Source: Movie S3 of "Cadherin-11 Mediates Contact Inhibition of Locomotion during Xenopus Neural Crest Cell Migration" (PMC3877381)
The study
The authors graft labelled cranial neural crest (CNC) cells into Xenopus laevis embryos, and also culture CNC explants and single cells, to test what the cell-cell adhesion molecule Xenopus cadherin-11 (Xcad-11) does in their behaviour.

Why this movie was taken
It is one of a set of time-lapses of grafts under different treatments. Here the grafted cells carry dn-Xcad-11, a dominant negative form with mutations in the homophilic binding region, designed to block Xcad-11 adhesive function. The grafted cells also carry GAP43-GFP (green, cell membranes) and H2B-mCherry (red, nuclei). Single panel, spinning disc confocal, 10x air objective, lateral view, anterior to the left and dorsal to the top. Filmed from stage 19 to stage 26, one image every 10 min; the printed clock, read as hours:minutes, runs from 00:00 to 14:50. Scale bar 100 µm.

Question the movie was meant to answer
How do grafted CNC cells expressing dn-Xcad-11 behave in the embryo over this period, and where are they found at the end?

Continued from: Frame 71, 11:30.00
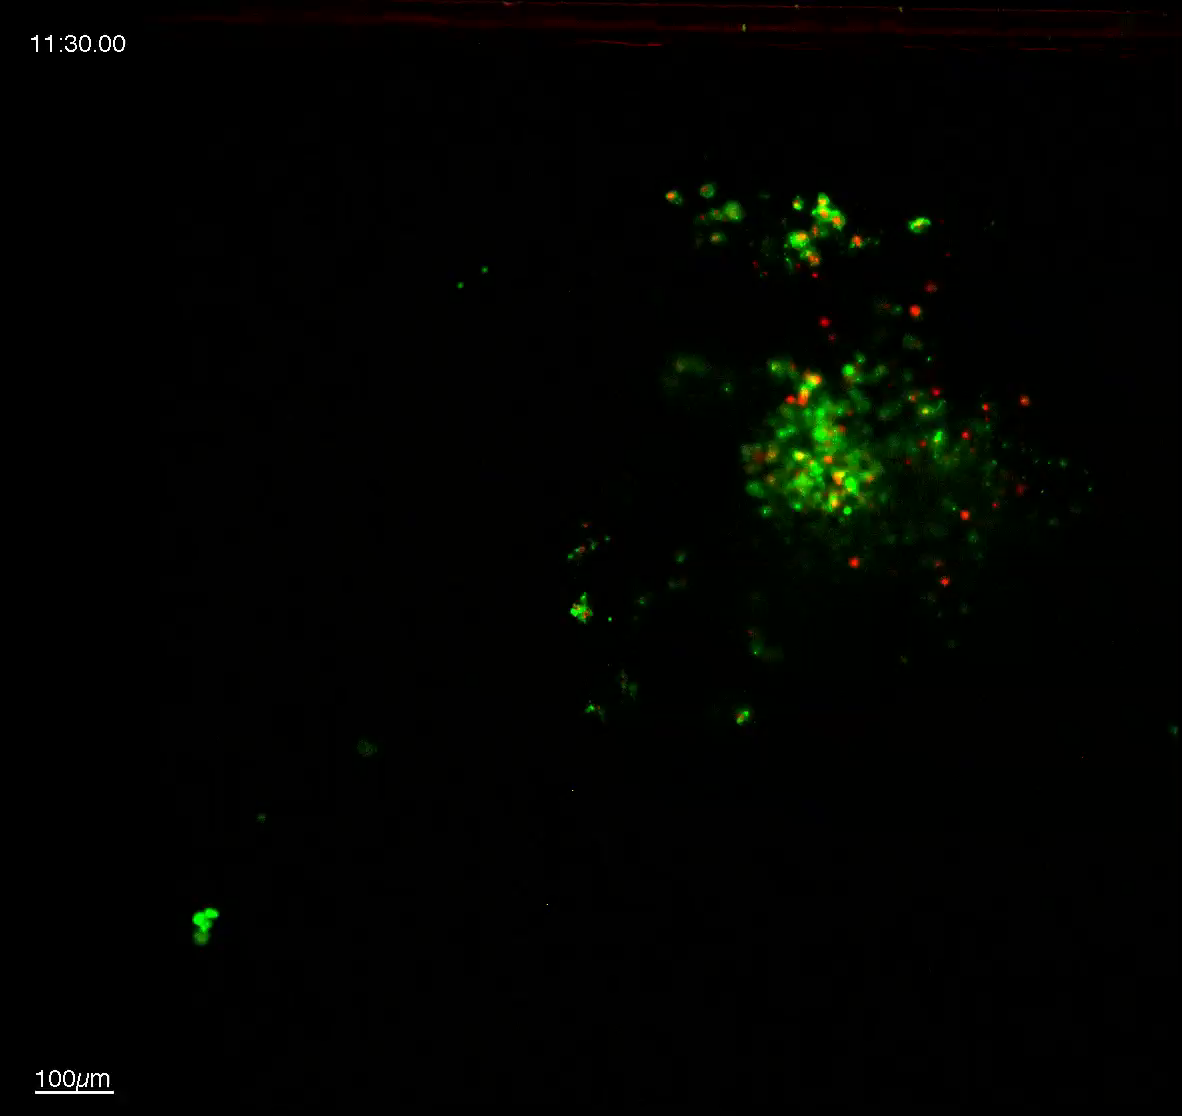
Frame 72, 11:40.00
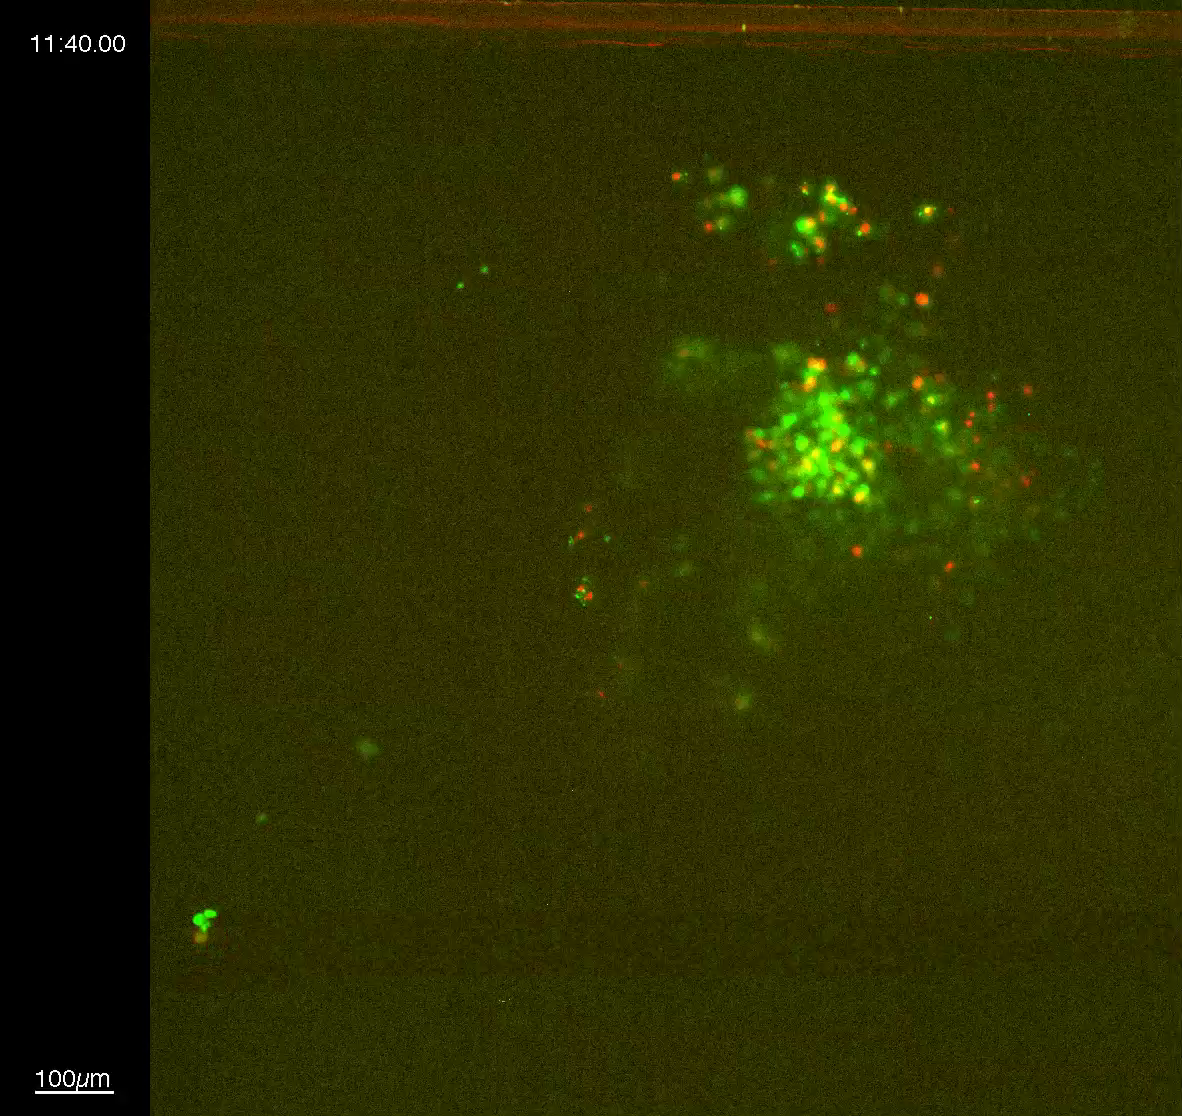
The grafted crest makes no migratory advance in these 10 min; the embryo carries it dorsally. The dorsal cells, the main mass, the cell at its ventral edge and the traceable ventral cells all rise about 15 to 25 µm, with a posterior shift of up to 10 µm dorsally that fades ventrally, as a slight tilt would give. The lowest posterior ventral body keeps pace this time, so its lag by 11:30 did not continue and is weak evidence for crawling. Two dim bodies near the stationary anteroventral cluster also stay fixed, so they too probably lie outside the embryo.

The main mass remains crowded and similar in size. A raised display makes the hazy GAP43-GFP patch anterior to it clearer, probably deeper cells already present rather than a new stream. The brightest anterior ventral cell now resolves into small GAP43-GFP puncta around two or three H2B-mCherry spots. It may be several small cells or one fragmenting cell; changed focus and display prevent a choice.

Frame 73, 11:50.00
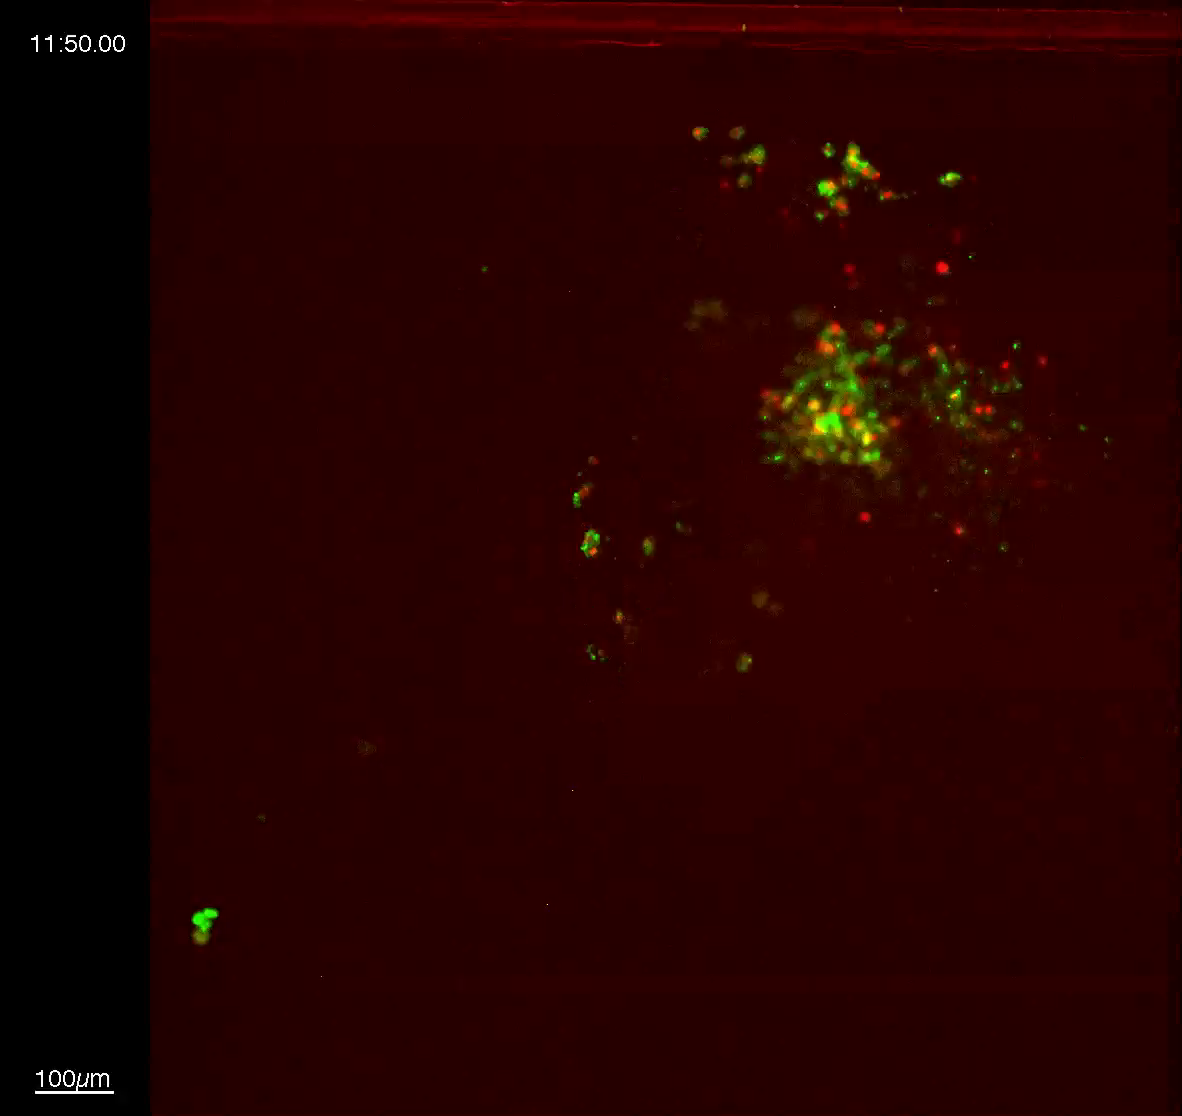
The embryo turns and drifts dorsally, and the grafted crest rides with it without a measurable migratory advance. Dorsal cells, main mass and ventral cells all rise together, by about 40 to 65 µm and most at the anterior end. The posterior shift is about 30 µm dorsally but nearly zero ventrally. Drift plus a turn of about three degrees accounts for most of this. The lowest posterior ventral body lags that expectation by under 10 µm, too little to call crawling. The anteroventral cluster and its two dim neighbours stay fixed, again fitting a place outside the embryo.

The main mass remains crowded, and a weaker GAP43-GFP display explains its sparser look. The hazy anterior patch moves with it, so those labelled cells probably lie in the embryo. The brightest anterior ventral object now has a beaded GAP43-GFP rim around H2B-mCherry spots, still compatible with small touching cells or one fragmenting cell. A dorsal cell bears a faint, beaded tail about 25 µm long, perhaps a protrusion or fragments.

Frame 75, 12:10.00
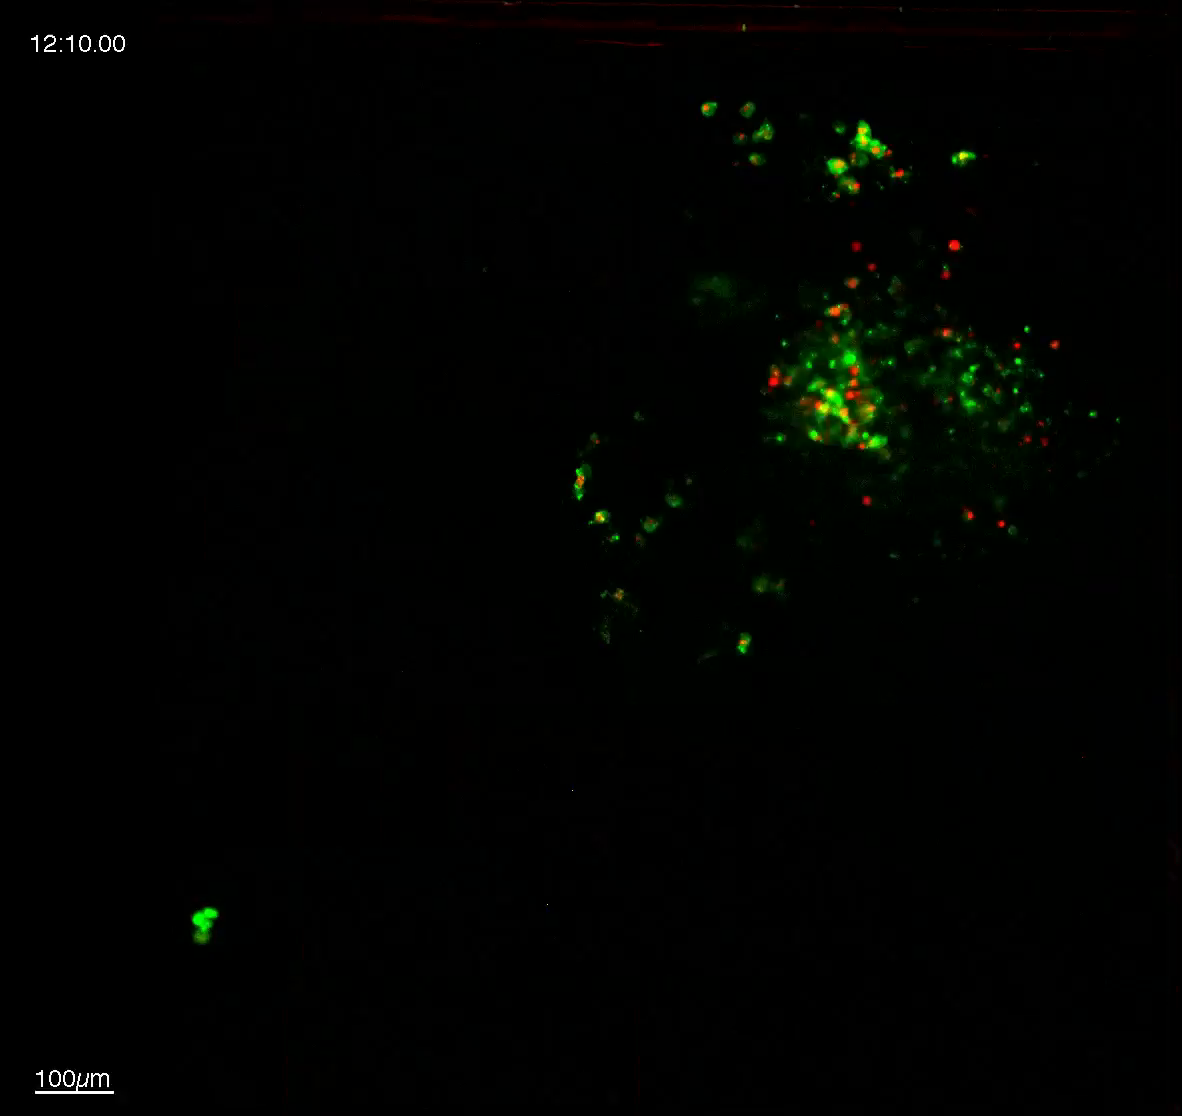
The grafted crest again makes no measurable ventral advance; the embryo carries it dorsally, more slowly than over the previous 10 min. The dorsal cells rise about 28 to 33 µm with an 11 to 16 µm posterior shift, while the cell at the main mass's ventral edge and most traceable ventral cells rise about 20 to 30 µm. Drift with slight tilt or stretching could explain the difference. The lowest posterior ventral body keeps pace with the mass's edge, so it still gives no evidence of crawling.

The mass seems looser and more punctate, but it was densely filled at 12:00, so display and focus, not dispersal within 10 min, probably explain this. The two dim anteroventral bodies likewise drop below the display.

The brightest anterior ventral object shrinks through 12:00 to a compact H2B-mCherry-containing body with GAP43-GFP puncta beside it. This modestly favours fragmentation, though separating small cells or changed focus remain possible. Just dorsal to it a different cell, now elongated and almost as bright around its nucleus, rises only about 15 µm and so falls some 10 µm behind the dorsal cells, a lag too small to call crawling. The dorsal cell's beaded tail is no longer distinct, so a sustained protrusion is unlikely.

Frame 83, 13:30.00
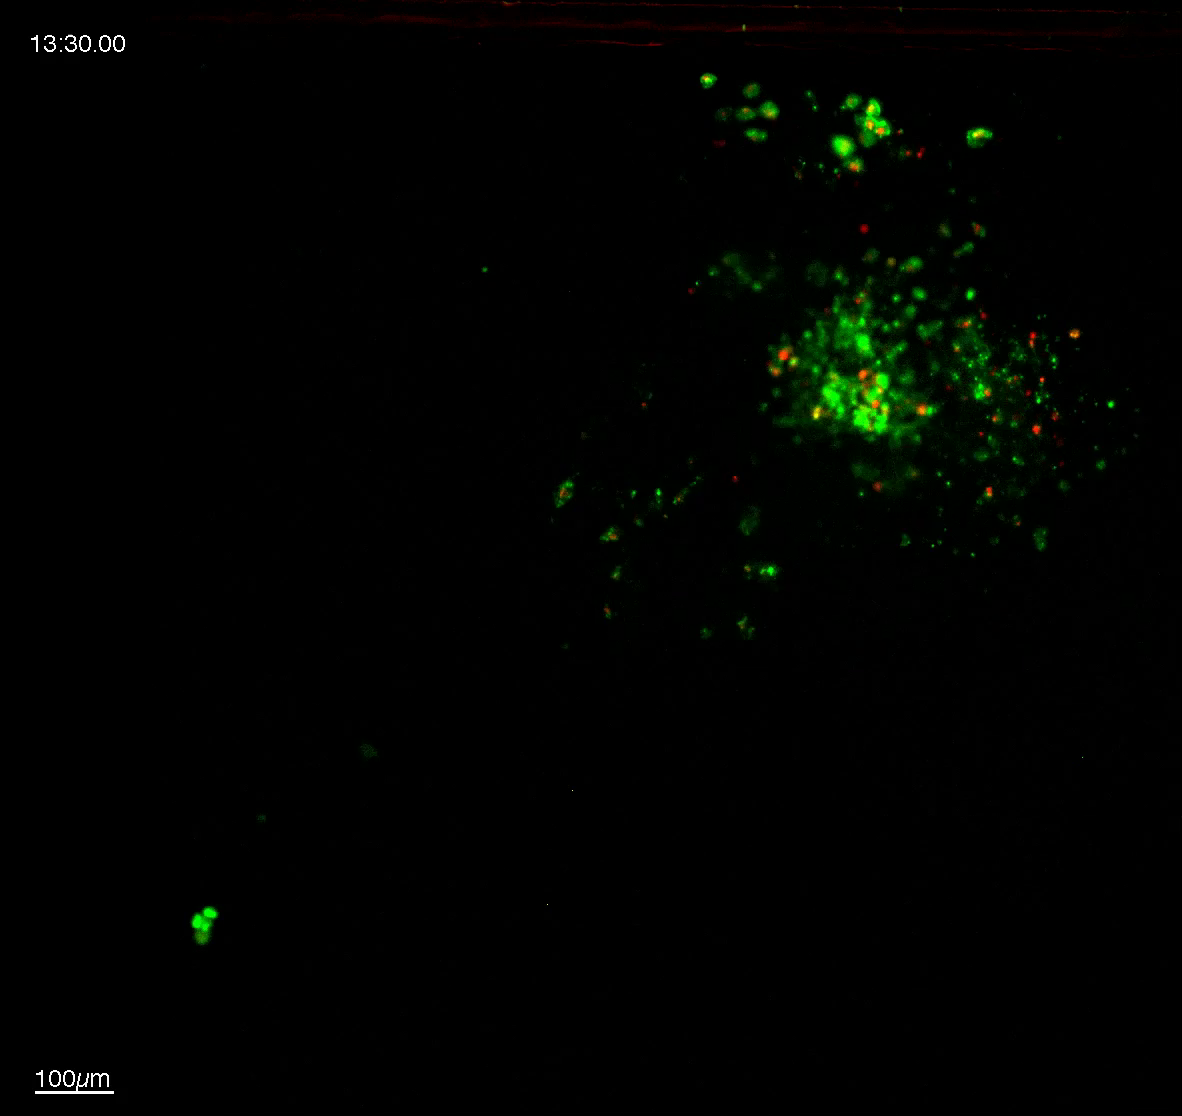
The embryo carries the graft dorsally until about 12:40, then nearly stops, and the main mass makes no clear ventral advance. Overall, the dorsal cells rise about 25 to 38 µm, the cell at the mass's ventral edge and most traceable ventral cells about 18 to 27 µm, and the dorsal row lengthens by another 6%, consistent with continued embryo elongation.

The elongated cell at the anterior edge of the ventral group, with a clear H2B-mCherry nucleus, is the exception. It already lags the rise, and after 12:40 moves about 24 µm ventrally and 15 µm anteriorly while the dorsal cells stay still, gaining about 40 µm on them in all, roughly 30 µm per hour. A smaller, dim H2B-mCherry-marked body dorsal to it takes the same direction from about 13:10, by some 20 µm. Two cells crawling along one route would explain this, as would local shifting of the tissue beneath them. The compact, beaded body seen beside it at 12:10 is another object; it breaks into dim puncta by 12:50, so fragmentation or loss of focus remains open there.

The mass remains crowded. From 12:50, separate GAP43-GFP-labelled bodies appear dorsally and posterodorsally, partly where H2B-mCherry spots lay, so focus and display probably revealed resident cells, though some loosening is possible. No ventral stream forms.

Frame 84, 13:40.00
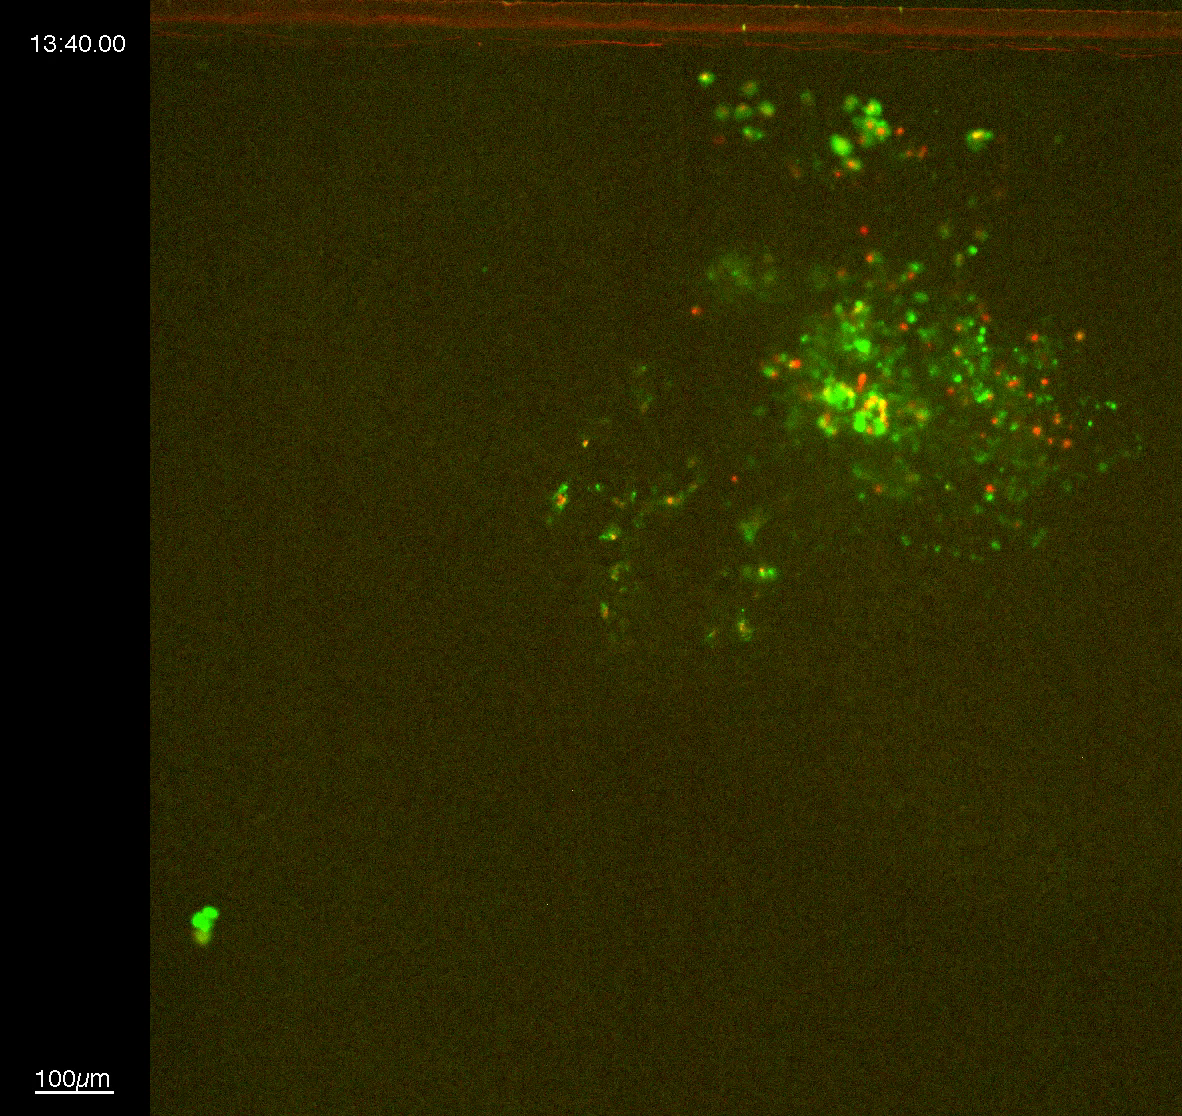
The embryo is almost still over these 10 min, and the main mass of grafted crest shows no ventral advance. The dorsal cells, the isolated H2B-mCherry spots around the mass and most traceable ventral cells, including the lowest posterior body, move by no more than about 5 µm. With so little drift, real migration should be easier to detect, yet no stream leaves the mass.

The elongated anterior ventral cell shifts about 5 to 10 µm ventrally and slightly anteriorly, the direction it has taken since 12:40. The small H2B-mCherry-marked body dorsal to it makes a similar ventral step, while the compact cells just posterior to both stay put. Crawling along a shared route gains a little support, though stretching confined to that strip of tissue could move both, and each step is small.

In the mass, bright GAP43-GFP cells remain packed together. Their altered nuclear pattern, and small bodies now visible among the anterior ventral cells, coincide with a brighter display and probably a focus change, so neither rearrangement nor new arrivals can be claimed.

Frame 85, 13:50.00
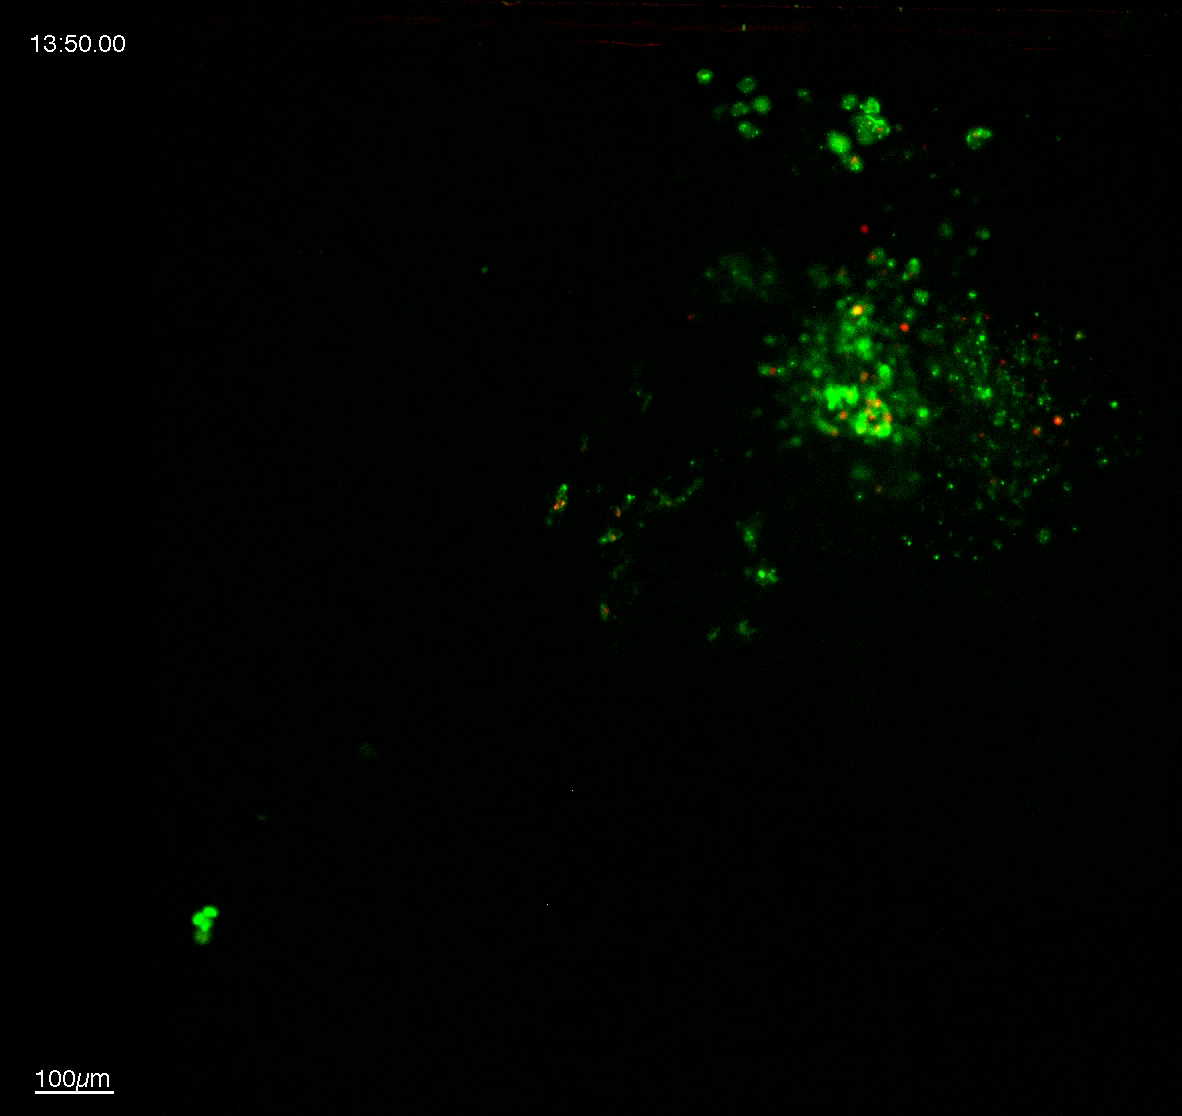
The grafted crest is essentially stationary, and the main mass still sends out no ventral stream. The dorsal cells, the GAP43-GFP-bright core of the mass and the traceable ventral cells, including the lowest posterior body, shift by no more than about 6 µm. The elongated anterior ventral cell's GAP43-GFP outline stays within a few micrometres of its last position, but its nucleus moves some 8 to 10 µm ventrally and anteriorly, toward the end facing its recent travel. That would fit a cell drawing its body forward between steps, so this quiet interval does not count against crawling.

A darker background makes membranes clearer: many cells in the mass appear as small rounded bodies packed together, and the dorsal cells also remain round, neither showing obvious protrusions at this resolution. The posterior region is full of fine GAP43-GFP puncta, many without clear H2B-mCherry nuclei. Some could be cell fragments, but the H2B-mCherry signal is weaker throughout, so cell death is not shown. The two dim bodies near the anteroventral cluster reappear, supporting display, not loss, as the reason they vanished.

